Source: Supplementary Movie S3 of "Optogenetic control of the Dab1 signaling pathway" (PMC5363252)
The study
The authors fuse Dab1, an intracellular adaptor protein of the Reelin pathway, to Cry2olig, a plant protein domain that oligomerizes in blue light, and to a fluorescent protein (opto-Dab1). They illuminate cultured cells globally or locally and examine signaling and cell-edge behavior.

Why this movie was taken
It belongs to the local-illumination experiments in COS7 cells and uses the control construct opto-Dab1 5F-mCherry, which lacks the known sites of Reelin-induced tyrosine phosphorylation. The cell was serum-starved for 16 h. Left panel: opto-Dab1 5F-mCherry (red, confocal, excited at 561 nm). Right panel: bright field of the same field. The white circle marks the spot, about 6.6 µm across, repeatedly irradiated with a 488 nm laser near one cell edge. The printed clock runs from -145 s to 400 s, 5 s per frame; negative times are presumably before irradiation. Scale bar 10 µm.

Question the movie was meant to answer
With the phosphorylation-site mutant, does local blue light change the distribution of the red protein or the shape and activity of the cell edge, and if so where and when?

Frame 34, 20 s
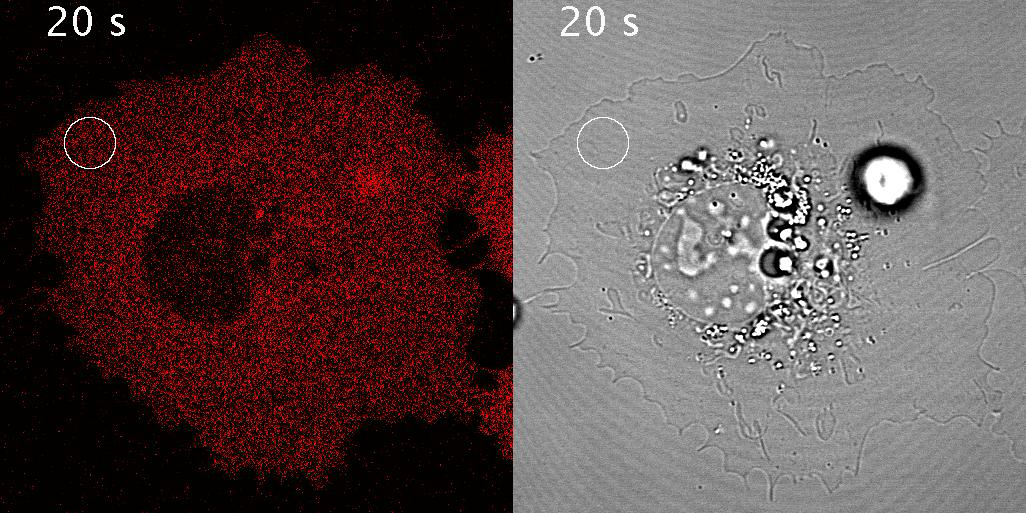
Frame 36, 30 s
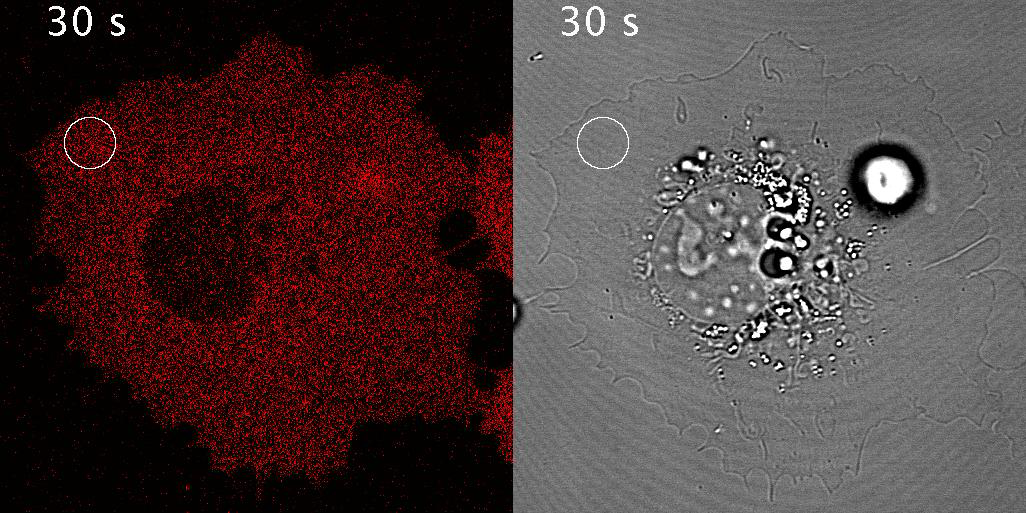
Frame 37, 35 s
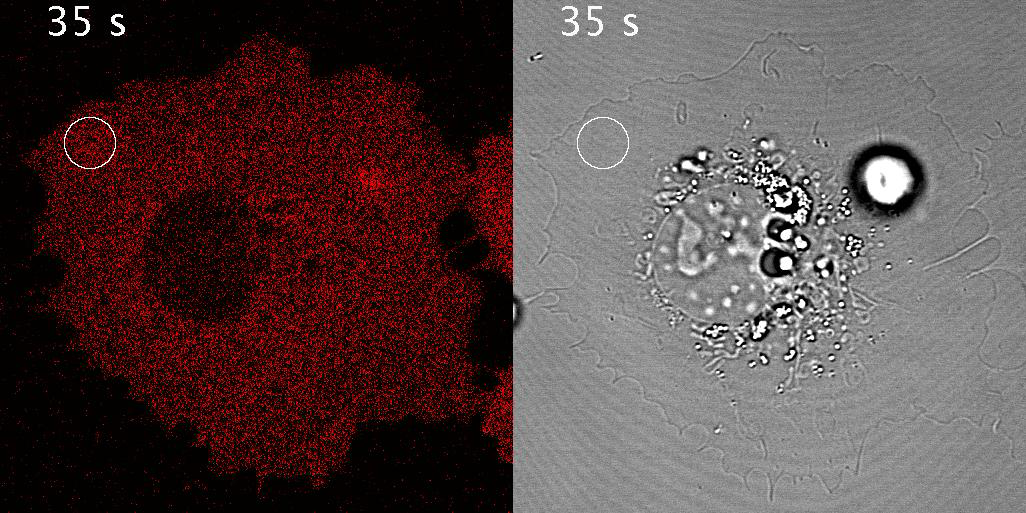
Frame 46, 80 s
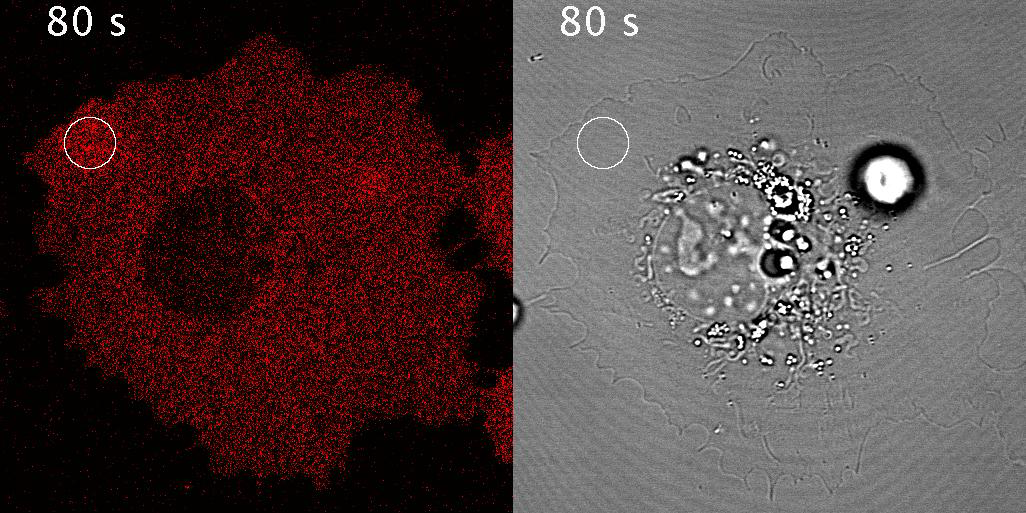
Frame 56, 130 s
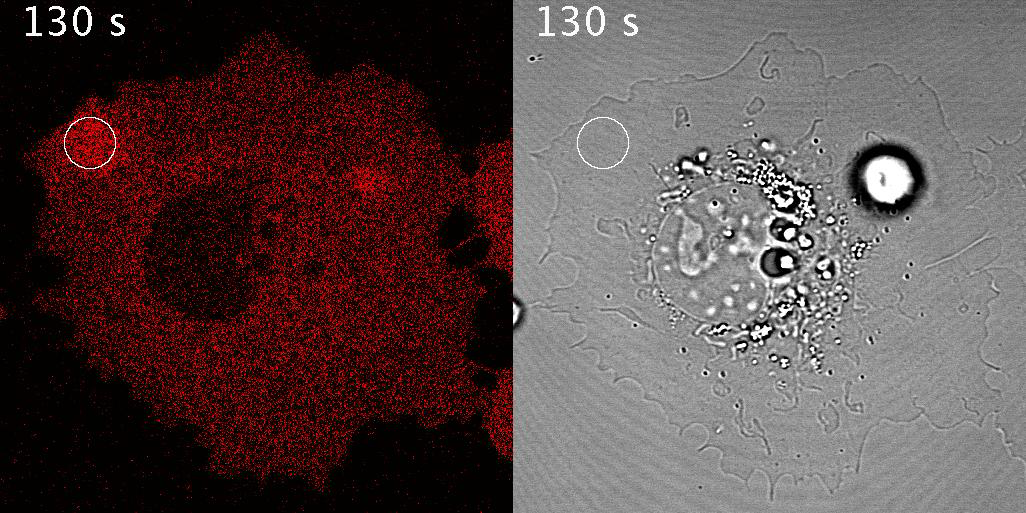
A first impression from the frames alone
Dab1 5F builds a fixed, mesh-like pool with persistent voids instead of discrete Cry2olig puncta. Seen: the mCherry signal in the spot rises from about 15 s. From about 85-130 s it turns mottled, and dense patches and dark gaps hold their places for 50 s or more, some for minutes. Established: Cry2olig often forms discrete, mobile puncta in cytoplasm. Inference: the fusion may be held on a stationary scaffold, such as plasma membrane via the Dab1 PTB domain, cortical actin or adhesions, and the voids may be organelles or places where that scaffold is missing. This would mean the known tyrosines are not needed for anchoring. Display clipping and the thin lamella limit the reading.

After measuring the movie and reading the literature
Light-gathered mutant Dab1 forms grainy, slowly changing patches
In the one mutant cell filmed, blue light gathers the phosphorylation-dead Dab1 fusion into a grainy pattern that stays nearly in place for minutes, most probably a crowded version of the membrane clusters that the normal fusion also forms.

Several decisive tests cannot be run here: there is one 5F cell, no Cry2olig-only or PTB-mutant control, no FRAP and no unclipped data. Mechanism is therefore inferred.

When a spot at the edge of this cell is lit with blue light, the phosphorylation-dead Dab1 fusion gathers there, and the first reader noticed that its mottle holds still. That is real. Red signal leaves its pre-light range between 10 and 15 s. From about a minute the grain begins to repeat between frames; by the end raw pixels still correlate at 0.33 after 50 s, while unlit cytoplasm and nucleus stay near zero. A simulation shows the same pattern at control brightness would have been found, and no such map is measurable before light.

'Fixed mesh instead of puncta' goes too far. The map slowly changes: noise-corrected similarity is about 0.86 between adjacent minutes and 0.32 over the whole period. Normal opto-Dab1 in Movie S1 changes at much the same pace, has the same late grain width, and its averaged frames show distinct, nearly stationary puncta. Movie S2 supports this only weakly, because edge and focus move. So persistence is not peculiar to the mutant: clear in one of two normal-fusion movies measured.

Some results go against a plain 'blurred puncta' reading. The dark gaps in S3 are deeper than display clipping explains: S1 clipped to a similar level hardly turns void-like. The red grain is also weakly anticorrelated with bright field taken at the same time in three of four windows, though not with bright field before light and not in the last window. Gaps may thus partly mark relief or vesicles that form during irradiation. The p values are uncorrected and this is one cell.

The paper already supplies most of the biology. It reports that 5F moves to membrane, ascribes capture to clustered PTB domains binding PIP2, and suggests that avidity limits diffusion. Fig. 2b shows 5F at the membrane, and Fig. S2C shows a crowded granular 5F field with dark gaps in TIRF. That the known tyrosines are not needed for capture is in print. What is left is a persistence measurement of individual grains and gaps. A similar PIP2-binding Cry2 fusion also clusters at the membrane under local light.

I judge the finding correctly spotted but over-read: most likely (about 75%) a crowded field of ordinary membrane clusters. Membrane, actin and adhesion markers under TIRF, with bleaching of half the spot, would decide whether the gaps follow any structure.

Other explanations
1. Noise, codec or fixed detector pattern: about 1%. Controls near zero, absent before light, map changes.
2. Organelles or vesicles already present before light exclude the protein: about 5%. Late red pattern does not match pre-light bright field (r 0.01 to 0.13, p 0.24-0.97) or pre-light red. Low contrast of the thin lamella limits this.
3. Gaps or surface relief that appear during irradiation (membrane topography, vesicles, weakly refractile clusters): about 10% as main cause. For: same-time bright-field anticorrelation in 3 of 4 windows; depth of the voids. Against: weak, lost in frames 98-110, p values uncorrected.
4. Pre-existing actin, adhesion or clathrin scaffold sets the positions: about 5%. No marker; the map drifts over minutes.
5. Cry2olig gel alone without membrane anchor: about 3%. Fig. 2b and S2C show 5F at membrane; no Cry2olig-only control.
6. A mesh peculiar to 5F: about 1%. One 5F cell; Fig. S2B and S2C look alike in kind.

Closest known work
Nearest: PMC5363252 (source, opened): same construct, 5F membrane recruitment and granular TIRF field shown. Left as new: only a persistence measurement in one cell.
PMC9530617 (CRY-BARs, opened in passages): Cry2-mCherry with a PIP2-binding I-BAR domain clusters at membrane under local light without CIBN; clusters colocalise with ezrin. Same in kind; different domain, HEK293T cells, remodels membrane.
PMC5482817 (CRY2clust, opened in passages): Cry2olig clusters in cytoplasm and nucleus, can accumulate at nuclear speckles; no membrane adaptor.
PMC5601944, PMC8131925, PMC7565336: search results only, not opened.

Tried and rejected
Fixed detector/codec pattern: rejected. Low brightness hiding pattern in controls: rejected by simulation. Drift: best shift between windows at most 1 px. Pre-existing red or bright-field structure: no match. My first view that clipping explains the void-like skew: withdrawn; it needs 39-59% clipping in S1 to reach -0.24 to -0.58, and matched clipping gives only -0.04 to -0.12. One dominant void as the cause of the skew: rejected, masking leaves -0.5 to -0.6. Autocorrelation bump at 13 px: not re-tested at that distance, not relied on. Checks (code error) and 41 (no output) were repeated as 37 and 42. S5: circle not isolated, so not scored. Literature search covers open papers only.

